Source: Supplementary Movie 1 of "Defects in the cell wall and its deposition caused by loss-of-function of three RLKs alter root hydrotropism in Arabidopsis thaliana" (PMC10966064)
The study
Root hydrotropism is growth of roots toward higher water potential. The authors compare plants lacking or overexpressing three related receptor-like kinases, ARH1, FEI1 and FEI2, and test how their roots respond to moisture gradients and osmotic stress.

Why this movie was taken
It follows the hydrotropism assay over time in two genotypes side by side. Four-day-old seedlings were moved from 1/2 MS medium to a split medium with 400 mM D-sorbitol at the bottom right, so water potential is lower on that side. Left root: wild type (Col-0). Right root: arh1-2 fei1-C fei2-C triple mutant (FEI1 and FEI2 edited by CRISPR-Cas9; fei2-C is thought to keep partial function). Greyscale transmitted-light-type images with no fluorescent marker; root tips point down at the start. Imaging ran continuously for 16 h, starting immediately after hydrostimulation began; no clock is printed and the frame interval is not stated. Scale bar 1 mm. A faint diagonal band at lower right is not identified.

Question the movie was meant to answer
How do the growth and direction of wild-type and triple-mutant roots compare over time on a moisture gradient?

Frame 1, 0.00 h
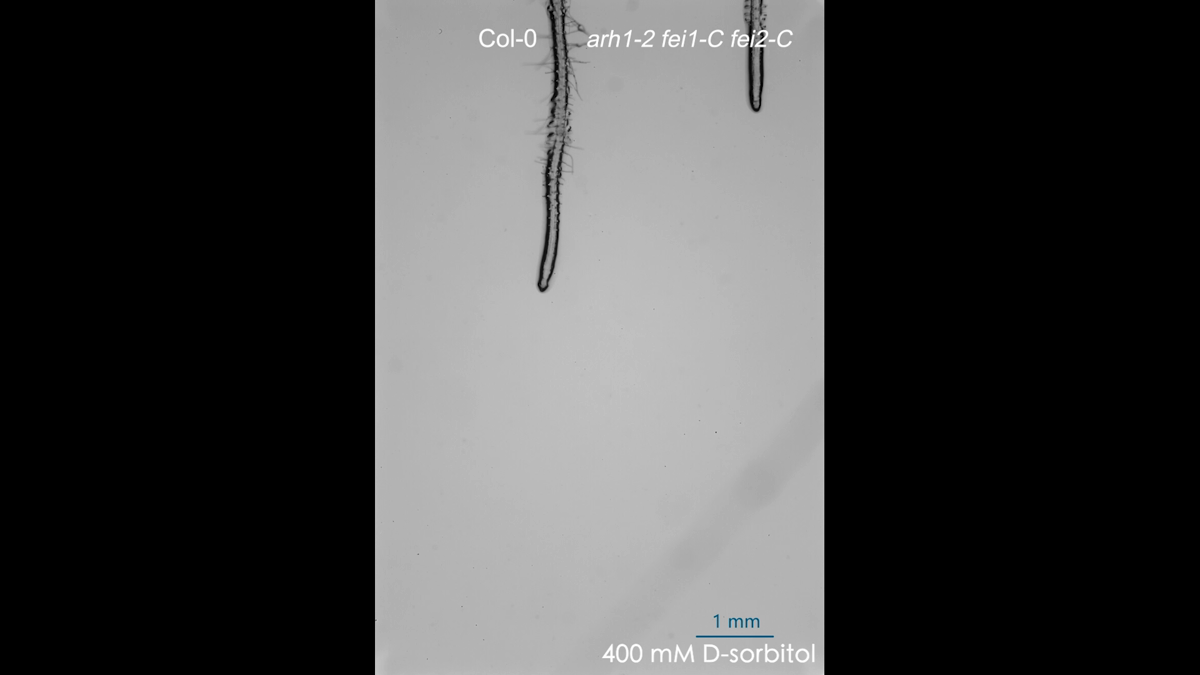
Each seedling root is a growth axis: a cap covers the meristem, which supplies cells to an elongation zone, and behind that cells mature and put out root hairs. Water drawn in by osmosis keeps the cells turgid, and elongation occurs where walls yield to that pressure. A root bends when its two flanks elongate unequally. Gravity sensed in the cap normally keeps the root pointing down. In hydrotropism, other work in Arabidopsis places water-potential sensing and response largely in the elongation zone, with ABA signalling and MIZ1 required in the cortex. The sorbitol lowers water potential toward the lower right, so bending to the left would be hydrotropic and would work against gravitropism. The experiment asks whether ARH1, FEI1 and FEI2 shape that response.

At this starting point both roots look turgid and intact, with smooth young tips and hairs emerging roughly 1 mm behind them. The mutant points straight down. The wild-type tip already leans slightly left, a pre-existing curve that cannot be credited to the gradient and must be subtracted from later bending. The wild-type tip also sits over 2 mm lower and farther left, so the two roots may meet different local gradients. Neither growth rate nor response can be judged yet.

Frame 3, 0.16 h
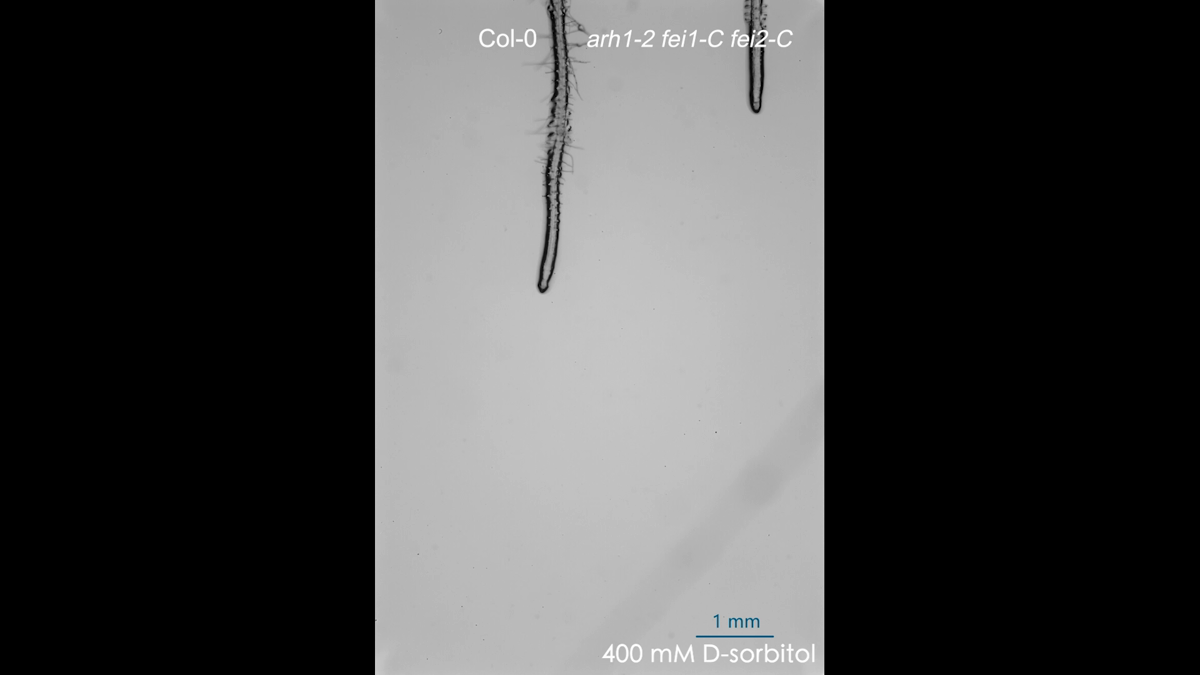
Both roots have barely advanced in these first ten minutes. Each tip sits at most about 20 µm lower, close to the smallest shift that can be measured here, and neither has changed direction. The wild type keeps the slight left lean it started with, and the mutant still points straight down. Neither root visibly shrinks or wrinkles, so there is no sign of gross turgor loss in either genotype.

This fits the physics of the assay: sorbitol probably takes hours to diffuse through millimetres of agar, so the gradient at the tips is likely still shallow. Bending also needs time for unequal flank elongation to accumulate. Slow early growth could equally reflect handling during transfer, which often checks root elongation briefly, so it can't yet be assigned to osmotic stress. No genotype difference is detectable yet.

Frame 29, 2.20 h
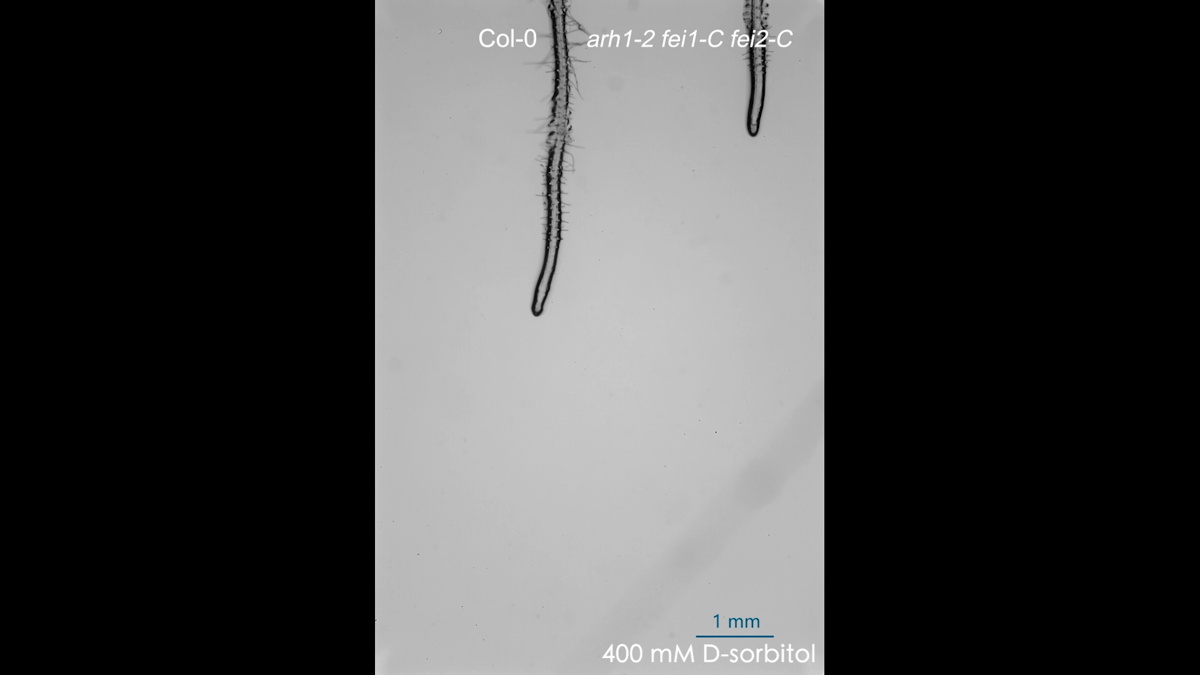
Both roots are elongating steadily at about the same rate. Each tip has advanced about 0.3 mm in two hours, or 0.15 mm/h, with no obvious pause. Cells in both elongation zones are therefore still taking up water and yielding, and neither genotype shows growth arrest. A steady rate rules out a stall but not a general slowing: handling at transfer or early osmotic stress could be holding both roots below their full rate. Behind the wild-type tip, maturing epidermal cells have extended short bulges into hairs.

Direction has begun to change in both roots, by a similar amount. The wild type's elongation zone leans further left, from about 11° to 17° off vertical. The mutant's, straight at first, now tilts about 8° left, so its right flank must have elongated a little more than its left. That is the hydrotropic direction, but such small angles could also be nutation or surface-guided skewing, and the gradient is probably still building. In other split-agar work, wild-type hydrotropic curvature became visible only after 6–12 h (PMC11085316). Losing these kinases has not prevented this early tilt, and no genotype difference in growth or bending is clear yet.

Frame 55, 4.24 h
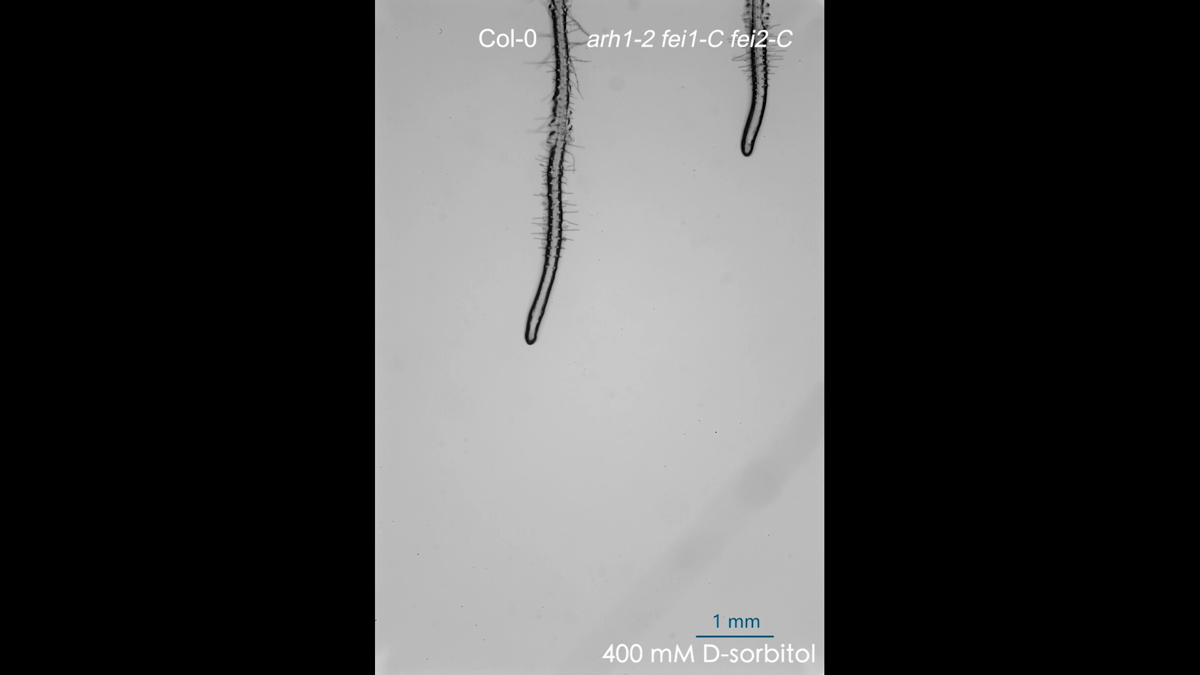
The mutant root is now bending, while the wild type mostly extends along the lean it already had. In the mutant, the tilt away from the sorbitol side grows gradually from a few degrees to roughly 15–20°. The curve lies just behind the tip, so cells on its right flank must be elongating faster than those on the left. The wild-type tip holds at about 15°, with little new curvature.

Both roots keep growing without pause, so turgor and wall yielding persist. The wild type advances about 0.38 mm (0.18–0.19 mm/h) and the mutant about 0.27 mm (0.13–0.14 mm/h), a first hint of divergence. Hairs lengthen on maturing epidermis in both.

Sustained tilting in the mutant makes a brief wobble less likely and suits hydrotropism outpacing gravitropic correction, but skewing remains possible. Loss of these kinases may favour bending; with one root each, in possibly different local gradients, that is only a guess.

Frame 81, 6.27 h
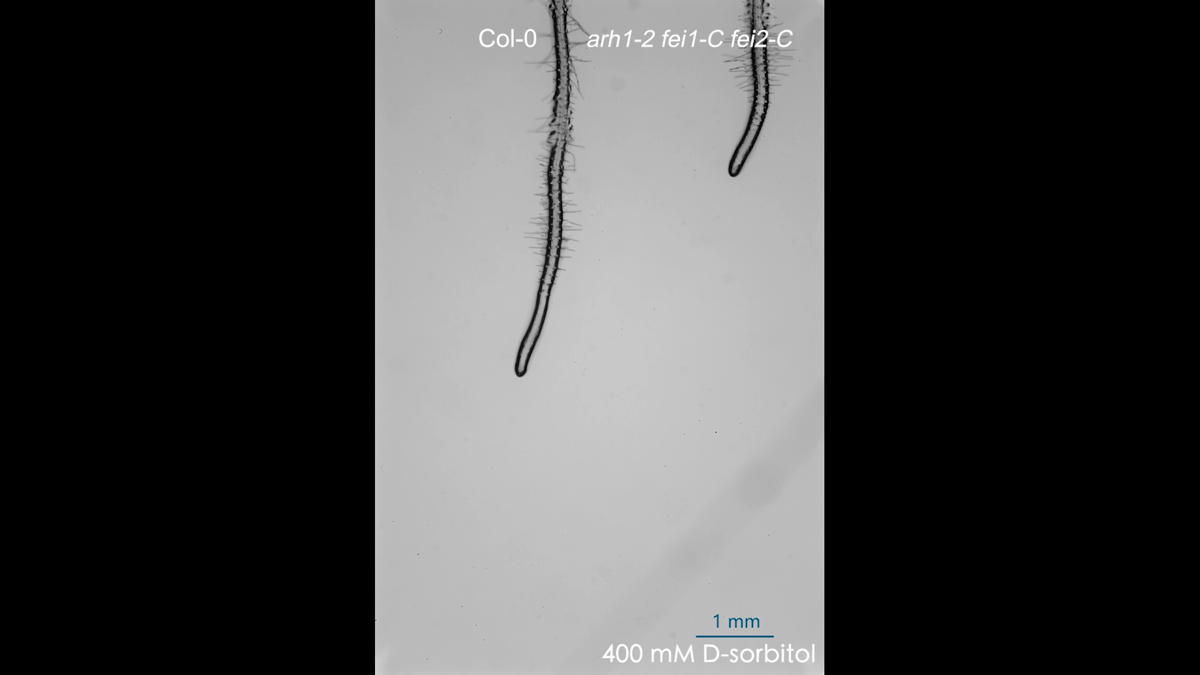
The mutant root is turning further from the sorbitol side, while the wild type grows faster and changes course less. The mutant's young axis tilts from about 16° to 27° from vertical, gradually and without reversal, so its right flank is still out-elongating its left. The earlier part of the bend stays put while the tip moves on, as expected once curved cells stop elongating and mature.

The wild type also leans a little further: its path goes from about 12° to 19° and its elongation zone slants slightly more. Its extreme tip points about 10° nearer to vertical than the zone behind. That offset was already present before this interval and has hardly changed, so it is no sign of a fresh correction; it could be a standing gravitropic counter-curvature opposing the tilt.

The mutant may let hydrotropism override gravity more readily, though local gradient and skewing remain alternatives. The wild-type tip advances about 0.43 mm (0.21 mm/h) and the mutant's about 0.31 mm (0.15 mm/h), widening the earlier gap. Since neither root slows, stronger bending here does not come from growth arrest.

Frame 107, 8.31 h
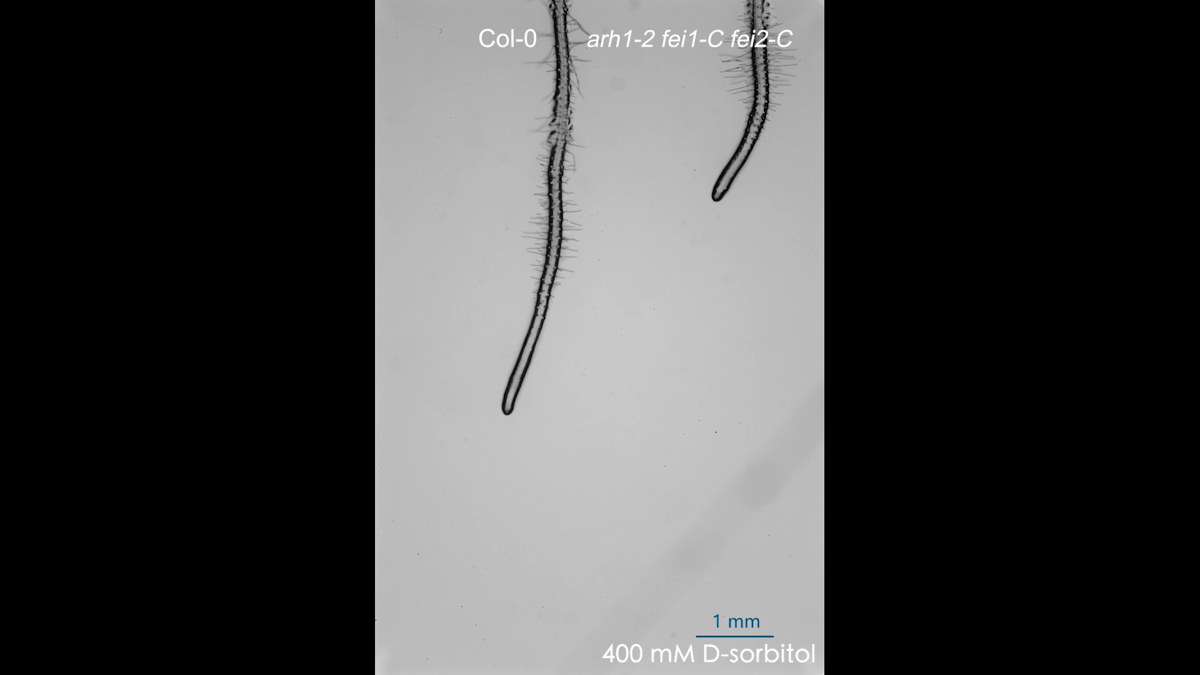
Both roots are growing faster while turning slows, so each now mainly extends along the angle it has reached. The mutant's path pauses near 31–34° from vertical, then creeps to about 37°, and its elongation zone gains only about 6° in two hours, roughly half the earlier turning. The right flank must still be elongating slightly faster than the left, but the two are closer to balance, perhaps because hydrotropic and gravitropic signals now nearly offset each other. Hair bulges are appearing along its bend, a sign that those epidermal cells are maturing and fixing the curvature in place.

The wild type travels about 18° from vertical, with its elongation zone straighter than before. Its more downward-pointing tip did not turn the root back, so any gravitropic correction there is holding the angle rather than reversing it.

The wild-type tip advances about 0.52 mm (0.26 mm/h) and the mutant's about 0.38 mm (0.19 mm/h). Any sorbitol reaching them has not visibly stopped elongation. The mutant's greater tilt persists despite slower growth, but unequal local gradients could still explain it.

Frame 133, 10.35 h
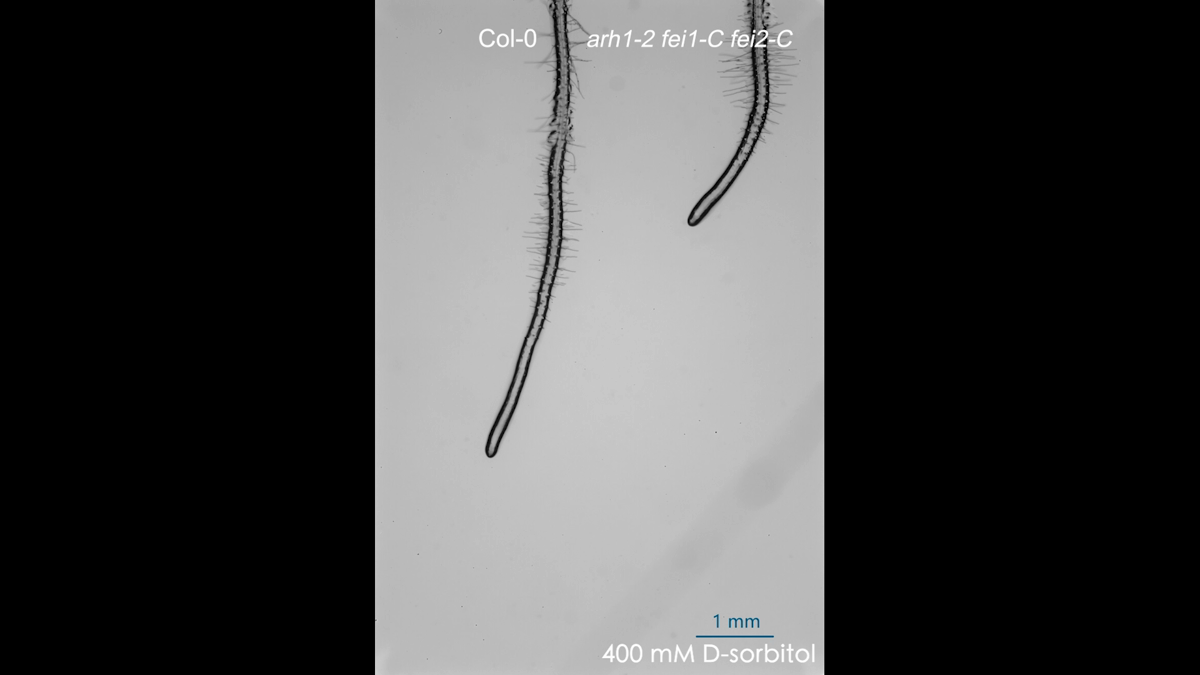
The mutant root is turning faster again, away from the sorbitol side. Its tip's path averages about 44° from vertical and becomes more sideways in the second hour, reaching about 50°, with no swing back. The right flank of the elongation zone must be lengthening clearly faster than the left again, after the slower turning of the previous interval. Gravity's corrective pull should strengthen as a root tilts, so continued turning suggests that hydrotropic drive is rising, perhaps as the gradient steepens, or that the gravity response is weakened. The second could happen even in normal roots: other work found that sorbitol attenuates Arabidopsis root gravitropism through MIZ1 (PMC12107133). The movie cannot separate these.

The wild type gains only a few degrees, following a path about 21° from vertical, while hairs emerge farther down its maturing axis.

Both roots keep accelerating: the wild type advances about 0.59 mm (0.29 mm/h) and the mutant 0.44 mm (0.22 mm/h). The mutant has stayed near three-quarters of wild-type speed since about 4 h, so its extra turning brings no further relative slowing. Unequal local gradients remain possible.

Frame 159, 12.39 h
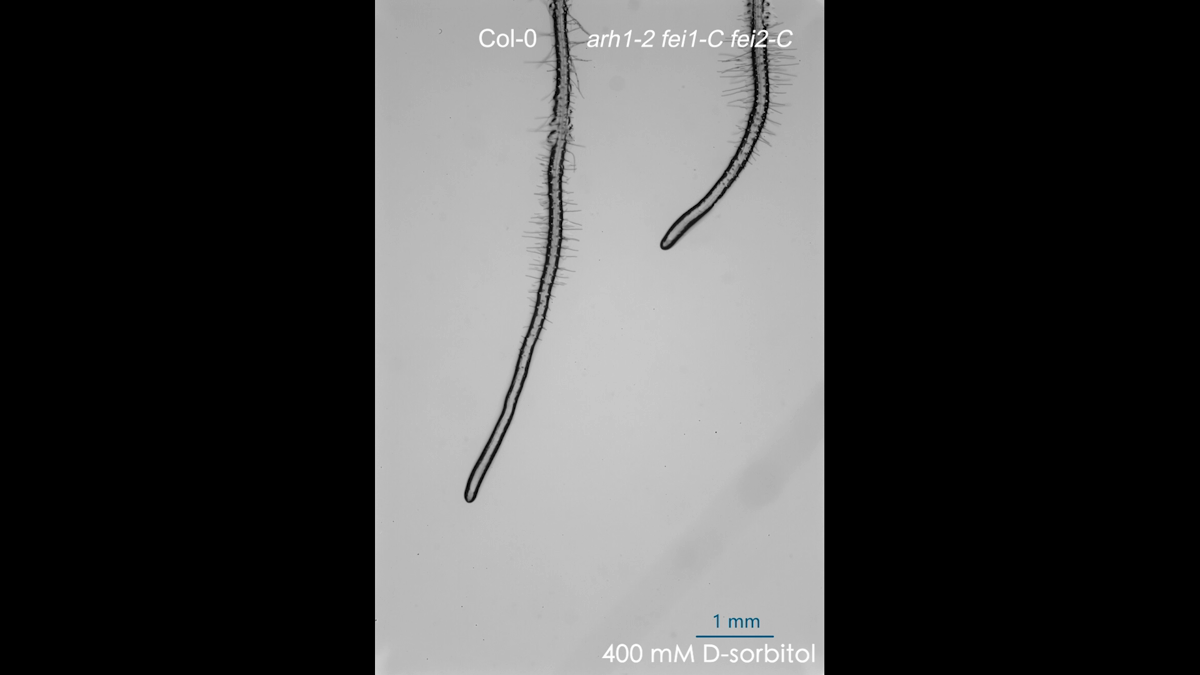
The mutant's bending has peaked for now. Its tip first grew roughly 50° from vertical, then eased to about 47°, leaving a shallow wave: the axis behind slants most sideways, while the youngest part points about 40° off vertical, curving back downward. The left flank near the tip must now be lengthening faster than the right, the reverse of the earlier bend. This is probably gravitropic correction as the tilt grew large, as proposed for falling curvature late in other split-agar assays (PMC11085316), though nutation could make a similar wave. It weakens the idea, raised at 10.35 h, that the mutant responds poorly to gravity. So does the paper's companion gravitropism movie, where a triple-mutant root laid horizontal came within about 12° of vertical by 8.6 h, as the wild type did. Neither tests gravity sensing under sorbitol. The older bend stays fixed.

The wild type is turning a little further from the sorbitol side, along a path about 26° from vertical, with a slight kink at the base of its newest slanted segment and a steeper extreme tip. Both roots appear to balance opposing cues, the mutant at the larger angle.

Growth continues at about 0.31 mm/h in the wild type and 0.23 mm/h in the mutant, so acceleration is easing without osmotic arrest.

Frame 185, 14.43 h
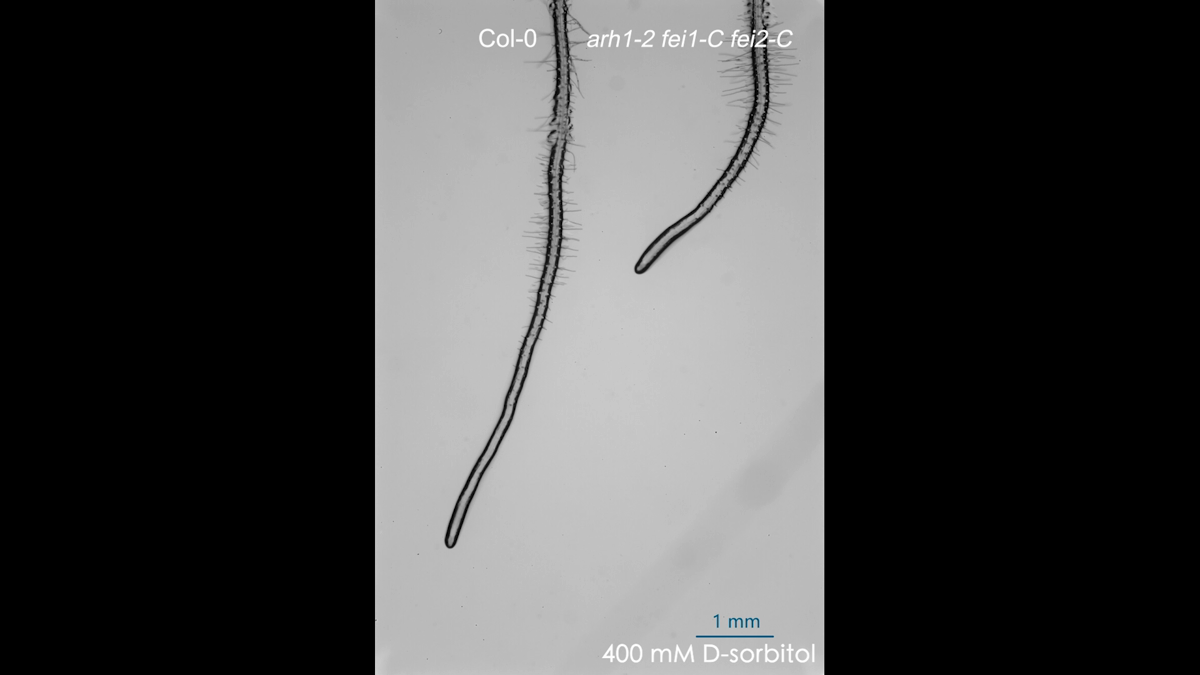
The wild type has begun turning back toward gravity, while the mutant largely holds its lean; neither tip is turning further from the sorbitol side. The wild type, which had been tilting more, keeps its 26° path for about an hour and then turns downward, reaching roughly 13° off vertical by the end, with its elongation zone following. Its left flank near the tip must be out-elongating the right, probably a gravitropic response, though nutation could look alike. The kink behind stays put as the tip moves on, so those cells have stopped elongating and locked in the earlier turn.

The mutant's path averages about 47°, slightly less sideways than its peak, and its tip still curves below the more slanted axis behind it. Its elongation zone eases by only two or three degrees, so its flanks are close to balance and it corrects far less than the wild type, although its greater tilt should give gravity the stronger pull.

Elongation has levelled off, at about 0.31 mm/h in the wild type and 0.22 mm/h in the mutant. The plateau could reflect mature growth zones or mild osmotic limitation; it is not arrest.

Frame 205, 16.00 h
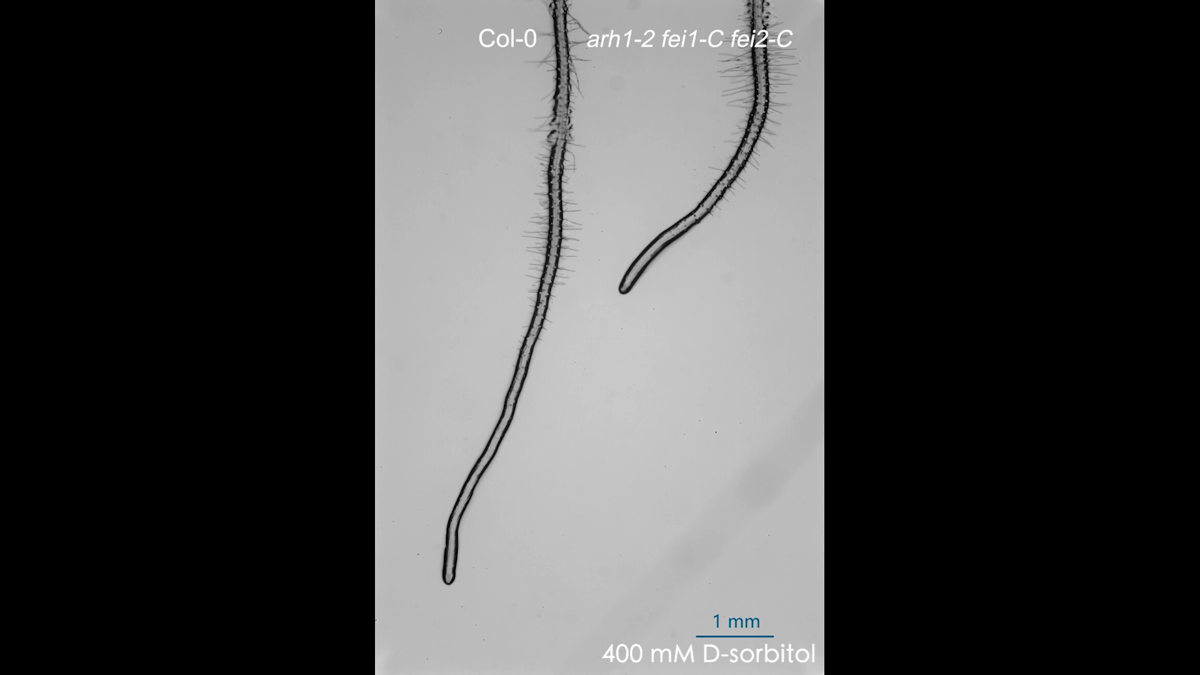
The wild-type root has now turned almost straight down, while the mutant corrects only partly and keeps growing away from the sorbitol side. In the wild type, the left flank must keep out-elongating the right: its tip first drifts slightly left, then descends nearly vertically, leaving a distinct bend behind the youngest segment. This is probably gravitropism overriding hydrotropic bending, completing the turn begun after 13.6 h. Nutation remains possible, but in the companion gravitropism movie a wild-type root that had reached vertical wandered only about 12°, less than this 25° swing.

The mutant's path eases from about 47° to roughly 38° from vertical, and its young axis curves gently downward, so it can still correct its direction.

Elongation stays near 0.30 mm/h in the wild type and 0.21 mm/h in the mutant, so neither is arrested. Over 16 h the mutant bent more and grew less. The extra bending fits these kinases restraining hydrotropism. The slower growth may be specific to this medium or to these roots, because the companion movie's mutant was no slower than its wild type. With one root per genotype and possibly different local gradients, the movie cannot prove either.

